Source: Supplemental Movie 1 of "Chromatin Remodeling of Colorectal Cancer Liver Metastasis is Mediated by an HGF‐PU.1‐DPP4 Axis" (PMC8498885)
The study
The authors compare primary colorectal tumours with liver metastases in mice and patient samples, and test what the peptidase DPP4 does in tumour cells, including how it affects neutrophils. DPP4 is known to truncate some neutrophil chemoattractants.

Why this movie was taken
Mouse neutrophils were co-cultured with human colorectal cancer cells in which DPP4 was knocked out by CRISPR/Cas9; a companion movie shows cells with DPP4. The tumour cells are HT29 or CRC57 (a patient-derived xenograft line); which one is not stated. The methods give about 100 neutrophils per tumour cell in a 96-well plate, filmed on an ImageXpress Pico. Single greyscale panel, no fluorescent marker shown. The printed clock runs from 0 to 18 hours over 19 frames, so about 1 h per frame. White arrows are added by the authors; their meaning is not explained. No scale bar.

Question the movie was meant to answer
How do neutrophils and DPP4-knockout tumour cells behave towards each other over time, and what becomes of the tumour cells?

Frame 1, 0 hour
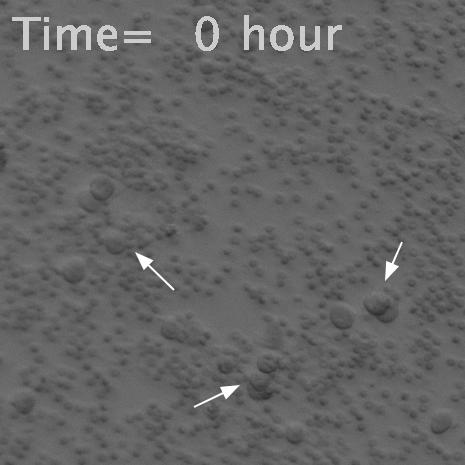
This is a two-cell-type culture: large human colorectal cancer cells lacking DPP4, outnumbered by small mouse neutrophils. Neutrophils normally crawl up gradients of chemoattractants, including CXC chemokines that epithelial tumour cells can secrete, and in other settings early arrivals release signals such as LTB4 that draw in more. At contact they can damage a target with oxidants and granule proteases, though in some tumours they support growth instead. DPP4, a peptidase on the cell surface, clips dipeptides from the N-termini of certain chemokines, altering their activity. Without it, the tumour cells may leave more attractant intact, so the co-culture tests whether neutrophils gather on them and whether the tumour cells then survive, grow or die.

At 0 h the system looks freshly mixed, with little sign of a response. The tumour cells are rounded and unspread, as expected of newly seeded epithelial cells, and their outlines are mostly smooth; they sit singly or in groups of two or three, including those at the arrows. The neutrophils are small, round and mostly separate, without obvious polarised shapes. Their patchy density probably reflects settling, since they form no consistent ring around tumour cells. A few touch tumour cells, but at this crowding chance contact is enough to explain that.

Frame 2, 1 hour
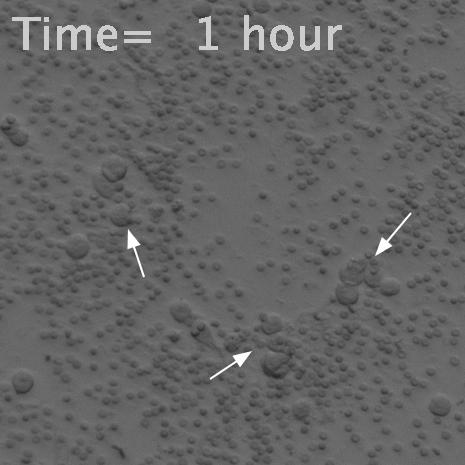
Neutrophils are beginning to engage some tumour cells, although there is still no general swarm. At the right-hand arrow, tumour cells that stood apart as a pair and a single now form one touching group of four bodies, the two outer ones slightly smaller. Three were resolvable at 0 h, so one cell may have divided, or the blurred, lobed stack may have hidden a fourth. Several neutrophils sit on the group's upper cells, whose outlines have turned bumpy. Neutrophils also press against and between the cells at the lower arrow. Tumour cells elsewhere remain smooth and nearly bare, so contact is uneven. That fits local attraction or adhesion at particular cells, but chance encounters in this crowd are not excluded, and sharper focus makes contacts easier to see than at 0 h.

Most neutrophils are still round, so widespread polarised crawling is not evident. Near the lower group, one cell has taken a tapered, spread shape with small cells on it, probably a tumour cell attaching to the plate. The contacted tumour cells show no clear lysis. Their uneven surfaces could be overlying neutrophils or early blebbing, and it is too soon to call this killing.

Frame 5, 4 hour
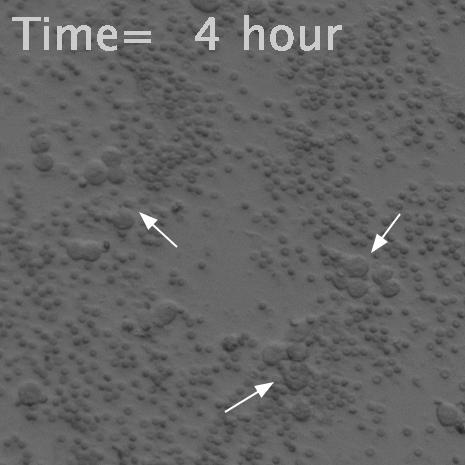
The tumour cells are dividing in the presence of neutrophils, while neutrophils stay attached to only some of them. Near the left arrow, the upper cell of the touching pair, large and round at 2 h, is replaced by two cells of about three-quarters its diameter at 3 h, making a trio. A second large round cell nearby becomes a two-lobed pair between 3 and 4 h. Both changes are best read as mitosis, so these cells are viable.

The tapered cell noted earlier rounds up by 2 h with neutrophils on it, turns lumpy by 3 h, and at 4 h only granular material and a few small cells remain beside its intact neighbour. That sequence would fit death and breakdown, possibly from neutrophil oxidants or proteases, but flattening, detachment or spontaneous death is not excluded.

The right-hand group now has smoother outlines, so its bumpiness at 1 h was probably overlying neutrophils, not lasting damage. The lower group rearranges, with one cell still studded with neutrophils. Several previously bare cells now have neutrophils at their edges. Most neutrophils stay round and dispersed, with a small clump near the lower group and a denser patch beside the trio, so any recruitment looks local and slow, without a general swarm.

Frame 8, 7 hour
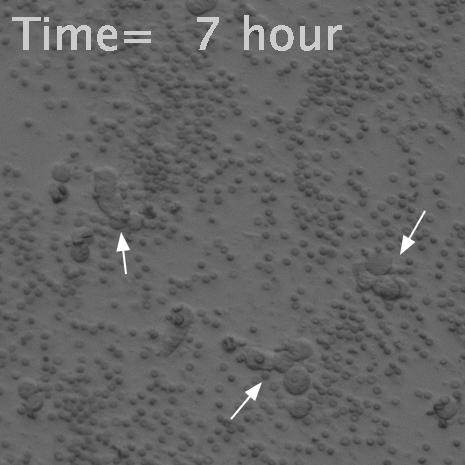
The tumour cells are now attaching, spreading and joining their neighbours, while neutrophils gather more densely near some of them. Near the left arrow, the trio draws together by 5 h, then stretches toward the single cell below and forms an elongated body reaching it by 7 h. Beside it, the neutrophil patch becomes more crowded between 4 and 5 h, by roughly a fifth, and then holds. That could be attraction to these tumour cells or to other neutrophils, or passive drift. The right-hand group closes into one compact cluster; integrin-based adhesion and cadherin contacts probably drive these changes.

The studded cell in the lower group is smooth and round from 5 h, so neutrophil contact can be transient without visible harm. Elsewhere contact increases: dark clumps of small cells sit on one of the upper-left pair, the former two-lobed pair and the lower-right cell. The far lower-left cell, bearing neutrophils at its edge, is replaced by two smaller touching bodies between 6 and 7 h, probably by division.

My earlier suggestion of death beside the central cell is weakened, because a flat body reappears there at 5 h and is elongated by 7 h, more like a thinly spread cell. Clear killing is not yet evident, and most neutrophils remain round.

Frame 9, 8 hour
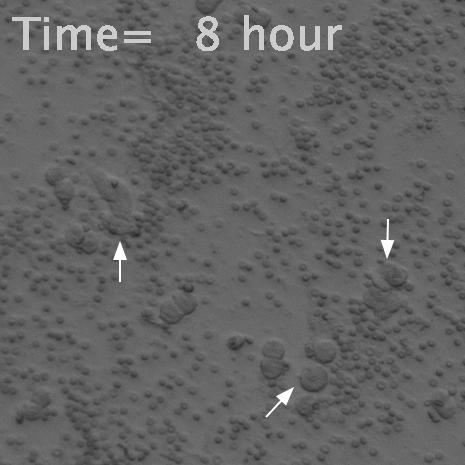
The tumour cells are remodelling their attachments quickly, and in different directions. In the lower group, the stretched chain gives way within the hour to smooth, round cells, leaving a stacked pair on one side and two cells on the other with a gap between. The central cell and its flat neighbour likewise become two plump, touching bodies. Loss of adhesion with actomyosin contraction would explain this; division is possible for either pair, but hourly frames cannot show it. Rounding here need not mean injury, since the outlines stay smooth, and the flat central body's return to a full shape further weakens my earlier suggestion of death.

By contrast, the long body at the left arrow broadens, and the lower cells of the right-hand group flatten into a thin patch with an uneven edge. Neutrophils lie close beside both, but the band of neutrophils between the right-hand and lower groups is no denser than at 7 h, so no new recruitment is evident there. The lowest cell of the lower group is now indistinct among small cells, so its fate is unclear. At the far lower-left, one of the two bodies lies flattened under neutrophils while the other stays round.

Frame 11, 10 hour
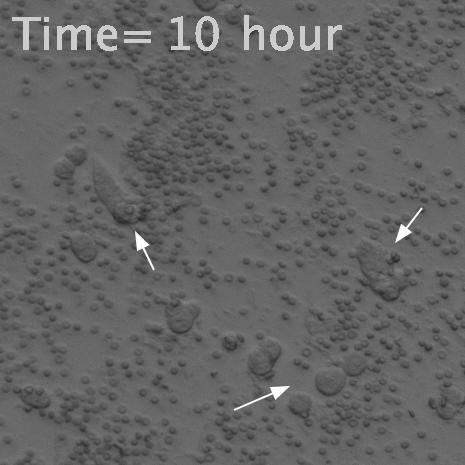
The tumour cells are splitting into two states: round and mostly clean, or irregular with neutrophils held against them. The right-hand group, a flat patch under a round cell at 8 h, contracts into a lumpy mass by 9 h and is a ragged body at 10 h, with a dark clump of small cells on its edge and a rough lower end. At the left arrow the long body narrows to a taper at one end, while neutrophils crowd its blunt, bumpy other end. Sustained contact could be injuring these cells through oxidants or proteases, but migration or contraction under adhering neutrophils would look similar, and neither has clearly lysed.

Contact is reversible at some cells and lasting at others. The upper-left pair and the former two-lobed pair shed most of their small cells and look smooth, and the central pair packs into one compact body. The lowest cell of the lower group, whose fate was unclear, is round and intact from 9 h. By contrast, neutrophils stay on the far lower-left cells, now a flattened oblong body, and on the lower-right cell, which now shows as two bodies through division or arrival of a neighbour. Most neutrophils stay round, so engagement remains selective.

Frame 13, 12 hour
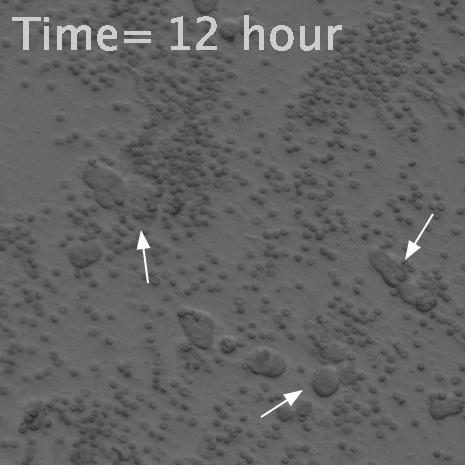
The tumour cells keep merging and spreading, and neutrophil contact mostly does not stop them. At the left arrow, the long body touches the upper-left pair at 11 h. By 12 h they have become one broad mass, with a full, smooth-edged part joined to a flat, granular part where neutrophils collect. Adhesion between the tumour cells probably drives this, although the granular part could be either a thin spread sheet or damaged cytoplasm.

The right-hand group resolves from a ragged mass into two joined bodies. The upper one regains a clean outline, which weakens the idea of progressive injury there, while the lower one stays rough with neutrophils beside it. The central pair becomes angular, and the stacked pair becomes a single oblong body.

Outcomes differ elsewhere. The lowest cell of the lower group is replaced by two small round bodies at 12 h, each about three-quarters of its diameter, which fits division better than fragmentation. The far lower-left body is largely hidden by a clump of small cells at 12 h, with only a rounded top showing, so it may be injured or just covered.

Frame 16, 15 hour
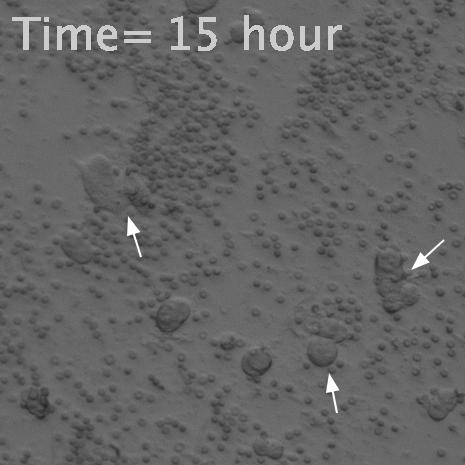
Neutrophil engagement is condensing onto a few sites while most tumour cells stay intact. At the left arrow, the granular part shrinks by 13 h into a compact, dark clump of small cells that persists to 15 h, whereas the joined smooth part spreads thin with pointed edges. This favours damage over spreading in the granular part, although retraction beneath neutrophils is possible. At the far lower-left, a smooth domed outline shows at 13 h before neutrophils cover most of it again by 15 h, so the body persists under the clump and death there is not established.

The right-hand group flattens at 13 h, contracts into smooth lobes at 14 h and is a lumpy cluster at 15 h with few neutrophils beside it, so its roughness again looks like reversible remodelling. In the lower group, the round cell stays smooth; the faint patch above becomes a thin sheet around a thicker body, probably a spread cell bearing neutrophils. The two small bodies persist as a smooth pair, further favouring division, and between 14 and 15 h they move toward the edge of the view. The stacked pair rounds into one outline with an inner contour, from overlap or possibly engulfment.

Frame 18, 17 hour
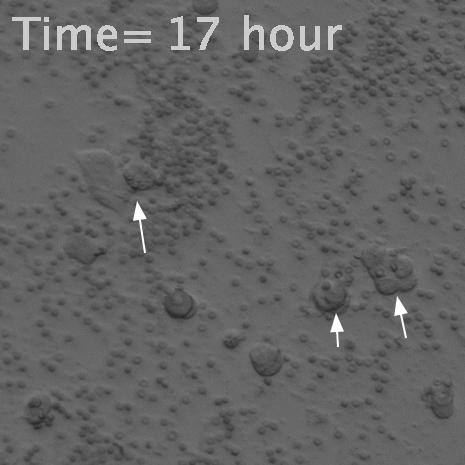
Tumour cells under neutrophil contact keep cycling between spreading and contraction, so they are mechanically active rather than simply being destroyed. The right-hand group flattens into one scalloped sheet at 16 h, then contracts by 17 h into a thick cluster with rounded bodies and a few neutrophil-sized cells on it. Actin-driven spreading and actomyosin contraction probably drive this. In the lower group, the round cell and the spread cell above it come together between 16 and 17 h as one body with inner contours and small cells on top, which could be piling up or engulfment. Within that hour the round cell's position shifts by more than its own diameter toward the right-hand group, which hardly moves. The central pair also gains crescent-shaped inner contours at 16 and 17 h, whereas the stacked pair loses its own and is a single outline by 17 h.

The case for death at the far lower-left stays weak: a pale body shows behind the clump at 16 h and a rounded outline at 17 h. The granular part at the left arrow also rounds into a defined, neutrophil-studded body apart from its thin neighbour, so damage there is unproven. The small smooth pair is gone from 16 h; it lay at the edge of the view and was moving outward at 15 h, so it most likely left the field.

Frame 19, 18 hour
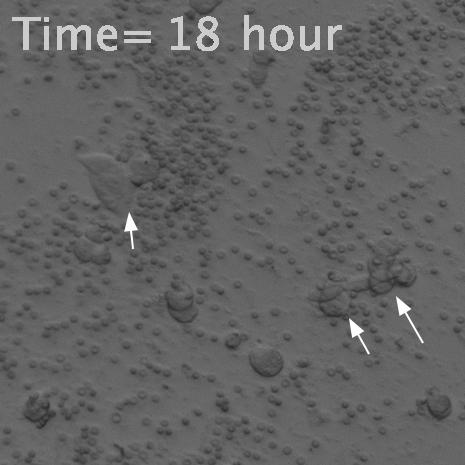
The tumour cells of the right-hand and lower groups reconnect at the end of the movie. The lower group's compact body opens within the hour into flatter, overlapping parts, and a slender extension bridges the gap to the right-hand group, which has become a cluster of overlapping lobes. Actin-driven spreading and new cell-cell adhesion probably do this. The lower group's reopening favours piling up over engulfment, but pale, thin-edged lobes could also be swelling or blebbing in injured cells.

At the left arrow, the thin cell grows fuller and touches its neighbour, which now looks smoother and less studded, further weakening damage there. The central pair, nearly concentric an hour ago, now shows two offset outlines, so overlap explains its inner contour better than engulfment. The stacked pair remains one smooth outline, so overlap, engulfment, fusion or loss of one cell all stay possible for it. The lower-right cell has shed some small cells and is a single rounded body with an inner contour, while the far lower-left clump persists, its fate unresolved.

Across 18 h, neutrophil contact is selective and often reversible, with most neutrophils still round and no unequivocal killing. Whether losing DPP4 matters requires the companion movie.

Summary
Mouse neutrophils, roughly 40 to 50 per DPP4-knockout tumour cell in view, can meet them by chance, adhesion or attraction. At 0 h the tumour cells are round and mostly bare. Contacts form from 1 h, and by 4 h several tumour cells carry neutrophils. Tumour cells also appear to divide: near the left arrow at 2 to 3 h and 3 to 4 h, at the far lower-left at 6 to 7 h, and in the lower group by 12 h. From 5 to 12 h they spread, contract and join, and some shed their neutrophils. By 15 h engagement is concentrated at a few sites, including the far lower-left cell. Between 16 and 17 h the lower group moves toward the right-hand group, and at 18 h a slender extension links them. Adhesion and actomyosin probably drive these shape changes.

Most neutrophils stay round. A patch beside the left arrow becomes denser by about 5 h and keeps its numbers to 18 h, although countable neutrophils in the field fall by about a quarter. Local retention or attraction could explain this, but seeding was already uneven.

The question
The movie answers this partly. Neutrophils contact some DPP4-knockout cells and stay clustered at a few (10, 15 and 18 h), but I see no general swarm. Most tumour cells followed remain intact, changing shape and joining others (4, 10 and 18 h). The strongest candidate for injury is the far lower-left cell, which is flattened under neutrophils at 10 h and mostly covered at 12 and 15 h, yet a rounded outline reappears at 13 and 17 h. The small pair missing from 16 h most likely left the view. The authors title the two movies as neutrophil-mediated killing, but without a viability marker and with hourly sampling, killing is neither shown nor excluded here.

In the companion movie, tumour cells with DPP4 also carry neutrophils, neutrophils also gather into patches, and most tumour cells also stay intact; its arrowed pair is rough for hours and ragged at the end. It has about a third fewer countable neutrophils early on and more tumour cells in view, and its clock starts at 1 h. One unmatched field each cannot show an effect of DPP4.

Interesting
First, the tumour cells that spread most, at the left and right arrows, also have persistent neutrophil contact, while several cleaner cells stay round. Neutrophil products might promote spreading, or spread cells might simply hold neutrophils better. Confidence is low, since the heavily studded far lower-left and lower-right cells spread little. Conditioned medium, protease inhibitors and tumour cells cultured alone would separate these.

Second, the lower group's round cell shifts by more than its own diameter in one hour (16 to 17 h) toward the nearly stationary right-hand group, before bridging to it at 18 h. I am confident of the convergence, but not of its cause, which could be tumour-cell attraction, contraction along an unseen attachment or random migration. Tracking many groups, with and without neutrophils and with E-cadherin blocked, would test this.

Third, the stacked pair has two lobes at 8 h, an inner contour at 14 and 15 h and one smooth outline at 17 and 18 h. This could be cell-in-cell engulfment, fusion, overlap or loss of one cell. The central pair looks nearly concentric at 16 and 17 h but separates into offset outlines at 18 h, so overlap alone can mimic engulfment here. Confidence is low. Entosis occurs in poorly attached carcinoma cells (PMC4091095) and can depend on RhoA/ROCK (PMC10787830), so mixing tumour cells with two membrane labels, confocal imaging and ROCK inhibition would distinguish these.

